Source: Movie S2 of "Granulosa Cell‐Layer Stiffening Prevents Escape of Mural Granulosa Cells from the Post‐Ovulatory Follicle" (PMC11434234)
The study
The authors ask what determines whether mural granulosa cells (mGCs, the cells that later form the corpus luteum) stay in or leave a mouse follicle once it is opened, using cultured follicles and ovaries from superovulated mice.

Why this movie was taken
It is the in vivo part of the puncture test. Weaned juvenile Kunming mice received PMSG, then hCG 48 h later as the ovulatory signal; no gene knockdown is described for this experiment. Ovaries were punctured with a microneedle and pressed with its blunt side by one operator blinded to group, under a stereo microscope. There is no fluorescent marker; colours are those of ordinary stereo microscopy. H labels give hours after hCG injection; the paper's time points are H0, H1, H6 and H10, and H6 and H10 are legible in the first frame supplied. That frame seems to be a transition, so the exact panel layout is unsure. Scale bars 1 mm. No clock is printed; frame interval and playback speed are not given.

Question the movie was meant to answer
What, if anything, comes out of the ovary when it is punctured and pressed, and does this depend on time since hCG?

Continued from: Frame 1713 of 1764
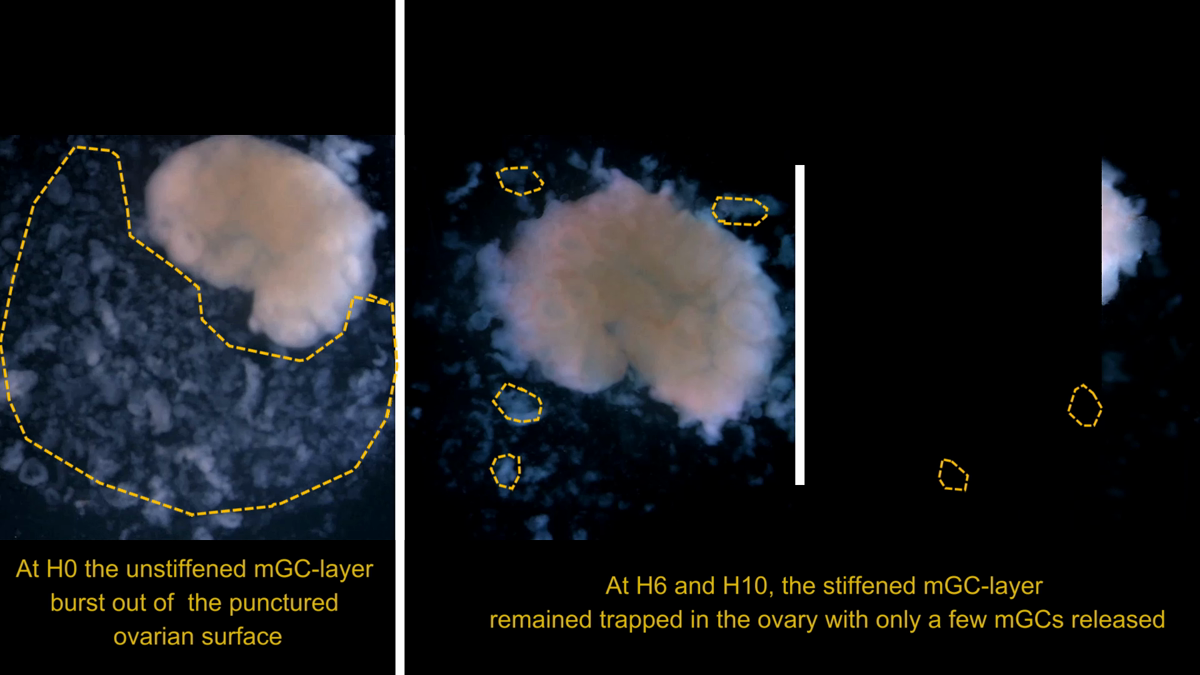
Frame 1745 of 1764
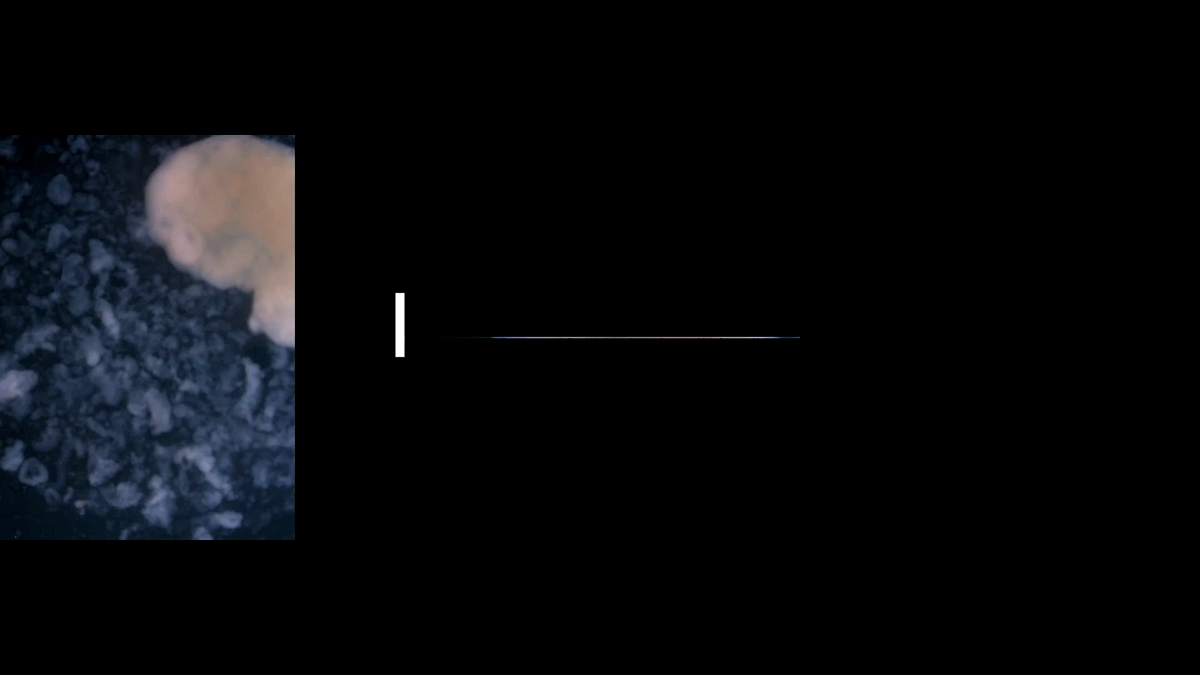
The mGCs show no new release or detachment: the closing wipe removes H6 and then part of H0 from view, while the held H0 tissue stays the same. The biological outcome is therefore unchanged.

The part of the H0 cloud still in view, now without its outline, shows that the freed tissue is mostly coherent pieces, including curled strips and a few ring-like bodies, rather than a fine haze of single cells. This supports the earlier reading that mGCs before hCG action still hold one another, yet the layer as a whole is easily expelled. The rings could be mGC sheets curled on themselves, but compact cumulus-oocyte complexes or small follicles knocked loose could look similar, so the cloud need not be purely mGCs. Such pieces also mean that cell-cell adhesion alone is probably not enough to keep the layer in the follicle.

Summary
PMSG grows antral follicles, each a fluid-filled sac lined by mural granulosa cells (mGCs). hCG then prepares them for rupture, which must release the oocyte and cumulus while sparing mGCs to form the corpus luteum. Puncture and pressing imposed that rupture early. Times are frame numbers, because no clock is given.

All three ovaries began intact, and at frame 433 clear domes marked fluid-filled follicles. H0 shed a wisp by frame 217, cloudy masses before 433, and by 825 a dense cloud containing curled strips, so its mGCs left as coherent pieces; smaller releases continued to 1389. H6 and H10 domes were opened one by one between 433 and 649, but most of their exposed mGC layer stayed as attached tufts, with a few small loose clumps at H10. H6 also bled beneath its surface, showing that handling broke vessels. The tufts became thick fringes by 1077 and survived pulling and swinging. The smooth lobes, still largely closed at 1201, turned ragged after puncture by 1389. By 1497 repeated handling had dislodged more clumps, most clearly at H6. The contrast persisted without tools at 1709.

hCG therefore probably makes the mGC layer resist expulsion, through stiffening, anchorage or both.

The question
Cloudy clumps and strips, which the authors outline as mGCs, come out of the punctured ovary, and the amount depends on time since hCG. At the end, detached material covers roughly 1-4 mm2 around H0 (cut off by the field), 0.5-0.9 mm2 around H6 and at most about 0.4 mm2 around H10. Frames 825, 1077, 1389 and 1709 show this best. The authors' companion movie of single isolated follicles gives the same order: a long strip leaves at H0, a small attached plug at H6 and almost nothing at H10, so the contrast does not need ovarian tissue around the follicle.

The movie answers partly: the contrast is clear, but one ovary is shown per stage, pressing and opened follicles are not visibly matched, and no marker separates mGCs from cumulus or torn wall. H1 is not shown, so the onset between H0 and H6 is unknown. Neither stiffness nor adhesion is measured.

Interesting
1. H0 tissue leaves as curled strips and ring-like bodies (frames 825, 1745). Cell-cell adhesion may precede hCG, leaving wall attachment or layer stiffness as the weak point. Moderately sure, as isolated H0 follicles also extrude a strip; cumulus complexes could form some rings. Test: stain the pieces for mGC, cumulus and junction markers, and check emptied follicles for bare basement membrane.

2. H10 domes give up only a few small loose clumps as they collapse (433 to 649), and the remaining tissue draws into strands that stay rooted in the ovary (1077, 1201, 1497). The clumps could be cumulus-oocyte complexes leaving while a stretchy mGC layer stays. Sure of the collapse and stretching, unsure of the tissue: cumulus matrix or torn wall could also stretch. Test: look for oocytes in the clumps, and pull labelled mGC layers with a force probe, with and without hyaluronidase, integrin blockade or myosin inhibition.

3. H6 ends with more detached material than H10 (1709), so resistance may keep strengthening after 6 h. Low confidence, given single ovaries and unmatched handling. Test: apply calibrated pressure to single follicles at H0, H1, H3, H6 and H10 and count expelled mGCs.

